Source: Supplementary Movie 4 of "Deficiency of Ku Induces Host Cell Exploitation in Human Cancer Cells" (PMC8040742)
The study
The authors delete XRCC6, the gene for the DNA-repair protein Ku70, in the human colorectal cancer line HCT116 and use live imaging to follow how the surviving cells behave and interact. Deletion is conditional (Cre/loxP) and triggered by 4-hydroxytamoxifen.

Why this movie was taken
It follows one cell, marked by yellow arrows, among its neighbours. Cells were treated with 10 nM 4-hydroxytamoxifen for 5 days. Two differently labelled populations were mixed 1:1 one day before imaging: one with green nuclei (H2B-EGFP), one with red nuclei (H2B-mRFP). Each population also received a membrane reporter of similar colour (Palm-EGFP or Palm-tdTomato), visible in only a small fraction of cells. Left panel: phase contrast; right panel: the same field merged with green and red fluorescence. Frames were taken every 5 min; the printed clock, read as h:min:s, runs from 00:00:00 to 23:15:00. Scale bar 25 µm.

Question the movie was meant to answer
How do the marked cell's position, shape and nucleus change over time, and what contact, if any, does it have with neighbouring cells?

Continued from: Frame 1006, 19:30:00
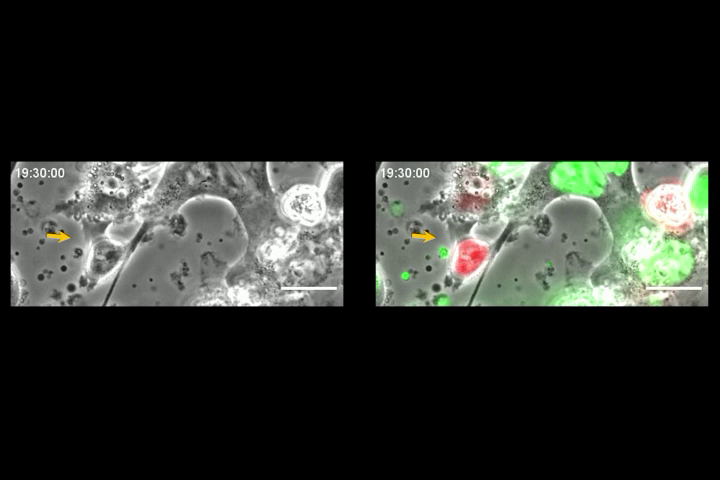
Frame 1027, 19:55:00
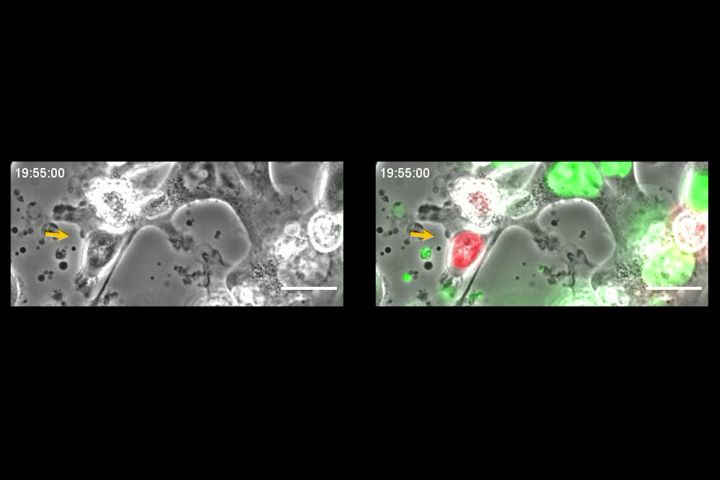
The marked cell stays spread and moves with the partner's arm, while the vacuole-rich cell above it abruptly contracts. The arm remains a taut strand and swings a few micrometres further toward the marked cell, whose nucleus also shifts about 3–4 µm, toward the contracting cell. The marked cell keeps a tapered tail, probably a trailing adhesion. Its nucleus is an oval of roughly 13 by 18 µm with distinct dark spots, probably nucleoli, which further supports interphase. No H2B-mRFP appears in the arm.

The granular neighbour begins broad and vacuolated. From 19:35 its margin brightens and draws in, leaving a compact, highly refractile body by 19:55. Loss of adhesion or dying is likely, but death is not shown. It holds weak mRFP signal, while a small, faintly EGFP-positive body becomes distinct beside it, so my 18:45 description of one EGFP-positive neighbour probably merged two cells. The bare pocket is nearly closed, but halo hides whether the contracting cell touches the marked one.

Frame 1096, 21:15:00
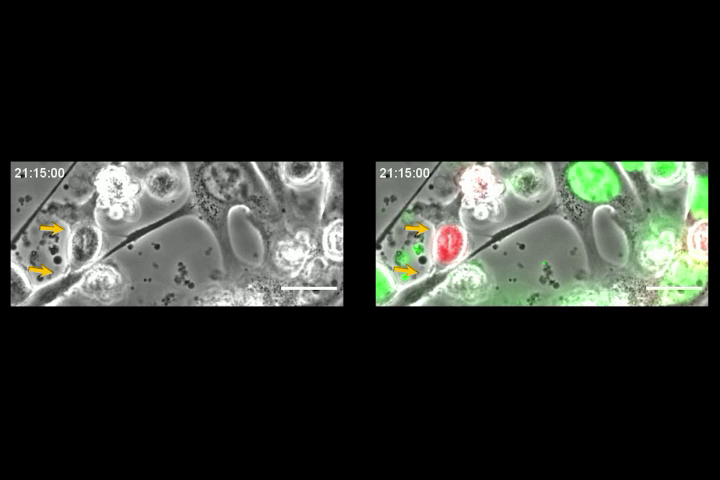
The marked cell rounds up again while a new, thicker process reaches its base. The taut strand beside it fades from view by 20:35, as a rounded granular cell crowds in; whether the strand released or was covered is unclear. The marked cell's own tail thins to a short remnant. From about 20:55 a thick dark process extends from the direction of another H2B-EGFP cell and meets the marked cell's base by 21:05. That cell is not the original partner, whose nucleus stays in view on the opposite side throughout. The process may belong to this second neighbour, or be the far part of the partner's old arm.

Between 21:10 and 21:15, an arched cytoplasmic band from the original partner straightens and slips along the marked cell to line up with this process. Sudden release of adhesion under tension is likely; whether the two join or merely touch is unresolved.

The marked H2B-mRFP nucleus stays whole, with a lengthwise groove from about 20:20. The groove is poor in H2B, so it is a fold rather than a metaphase plate. No H2B-mRFP enters the process. The contracted cell above develops distinct blebs, strengthening the reading that it is dying.

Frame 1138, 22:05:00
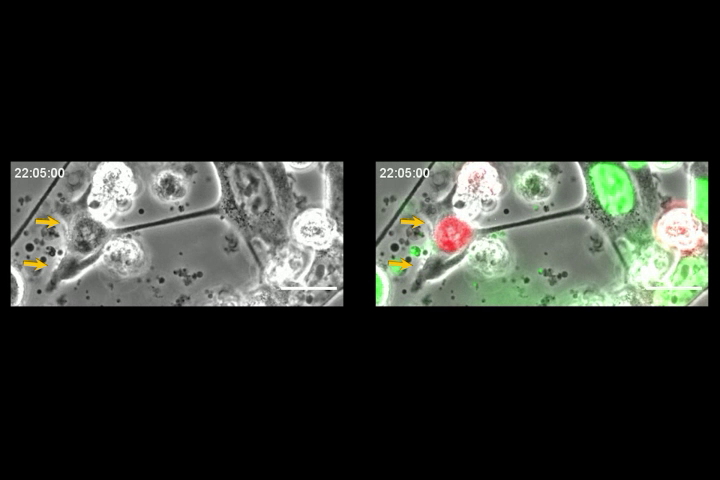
The marked cell respreads and becomes anchored under tension to its original H2B-EGFP partner. Its halo thins from 21:25, and it grows angular as the partner's arm slides from its base up to its side. By 21:55 the marked nucleus points toward the arm, so the attachment probably bears load. By 22:05 the arm is a straight, dark cable that appears to run into the marked cell, though adhesion and a cytoplasmic bridge look alike here. No H2B label crosses.

Between 21:55 and 22:00 the thick process at the marked cell's base loses its far connection and recoils to a free, blunt end, but it stays with the marked cell. By 22:05 little of a boundary between them can be seen. Because this process came in from outside and was separate from the marked cell's own tail, the marked cell may now be holding, or have incorporated, a severed piece of another cell's cytoplasm. Tight adhesion would look the same.

The H2B-mRFP nucleus broadens from about 11 to 16 µm across and its groove fades, consistent with a fold opening as the cell flattens. The partner's nucleus elongates, and a thin cytoplasmic strand below it narrows but still holds at 22:05.

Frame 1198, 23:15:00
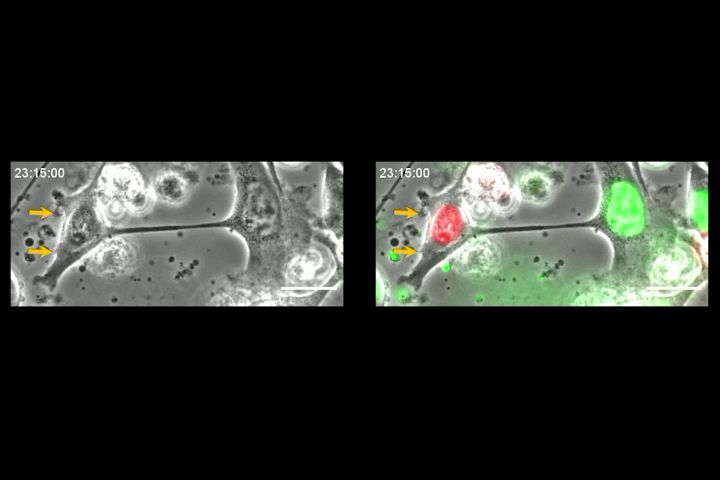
The marked cell ends the movie spread and under tension, with the cable to its original H2B-EGFP partner stretching rather than breaking. As the partner's nucleus shifts about 11 µm and the marked nucleus about 5 µm, the nuclear centres separate from about 74 to 80 µm, and the cable lengthens, thins and stays straight. The firm link could be adhesion or a cytoplasmic bridge.

The severed process at the marked cell's base now behaves as its tail: no seam is visible, and from about 22:25 it carries a splayed foot that reaches outward, probably gripping through new adhesions opposite the cable. This fits cytoplasm gained from a neighbour, but neither label marks the cytoplasm clearly enough to prove transfer. The marked nucleus narrows from about 16 to 14 µm, lengthens to about 19 µm and aligns roughly with the tail, probably under cytoskeletal tension. It stays whole and in interphase.

The partner's margin below the cable bows into a smooth arc by 23:05, typical of a contractile edge between adhesions. The rounded mRFP-positive cell beside it moves away after 22:50.

Across the movie, contact with one partner is long-lasting and the early nuclear trapping reversible, with no stable H2B mixing. Ku70 loss as its cause is not tested here.

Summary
HCT116 cells pull on one another through firm contacts, and the marked H2B-mRFP cell repeatedly changed shape under these forces. An H2B-EGFP partner spread across a gap and touched it between about 01:20 and 01:45; the marked cell flattened, and by 03:10–04:25 its nucleus overlapped the partner. From about 04:25 the marked cell pulled away, but roughly 60% of its chromatin stayed behind in the partner's outline, so the nucleus was drawn into an hourglass through a narrow neck. Chromatin drained back in steps: about 40% remained in the trapped lobe by 07:00, it stalled there until the partner recoiled at 08:50–09:00, and it was withdrawn by 10:35, leaving one whole, folded nucleus. The attachment bore load as the pair drifted. From 17:10 to 18:45 the partner's body pulled away, leaving an arm beside the marked cell. The marked cell rounded and respread more than once without forming a metaphase plate. After 20:55 a thick process reached its base from the direction of a second H2B-EGFP cell; by 22:00 it had broken from its far end but stayed with the marked cell as a tail. The marked cell ended spread at 23:15, its nucleus intact, between this tail and a taut cable to the original partner.

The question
Partly answered. Position, shape and nuclear changes are clear: the cell goes from compact and isolated (00:00), to nuclear trapping in the partner's outline (04:25–10:20, clearest around 05:05 and 08:30), to a whole nucleus beside the partner (10:35–13:10), to rounding beside its arm (18:45), and to a spread cell on a cable (23:15). The partner's nucleus can be followed throughout, so the final cable links the same two cells that first met. Contact is long-lasting and load-bearing, but its nature is not resolved. Membranes cannot be traced at the neck or cable, and a projected image cannot separate a pocket or fusion pore from overlap. The two lobes are not good evidence of a division: they form from one interphase nucleus without visible condensation and come back together. H2B labels never visibly mixed, but slow histone exchange cannot exclude shared cytoplasm. Without a Ku70 readout or untreated control, cause is untested; the paper also describes host invasion in DAOY cells, with no Ku70 deletion mentioned for that movie.

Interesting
First, the nucleus is trapped in a neighbour's outline and pulled free over six hours. This could be exit from a shallow cell-in-cell pocket, a transient opening between cells, or simple overlap. I am confident of the withdrawal and deformation, but not of true entry. The entotic hallmarks, a spacious vacuole and a crescent-shaped host nucleus (PMC7563411), are not evident. Confocal imaging with both membranes labelled would decide; lamin, cGAS and γH2AX markers would show whether squeezing ruptures the envelope or damages DNA.

Second, the marked cell keeps a process that came from outside and broke from its far end. It may have gained a neighbour's cytoplasm, or only stuck to it. Confidence is low, because the membrane boundary is not resolved. A cytoplasmic dye or photoactivated protein in the neighbours would test transfer here and through the cable.

Third, the marked cell shows no division in 23 hours despite rounding episodes. HCT116 normally doubles in roughly a day, so this may be arrest or delay after Ku70 loss, or chance in one cell. FUCCI, p21 and Ku70 staining of many tracked cells, with untreated controls, would test it.

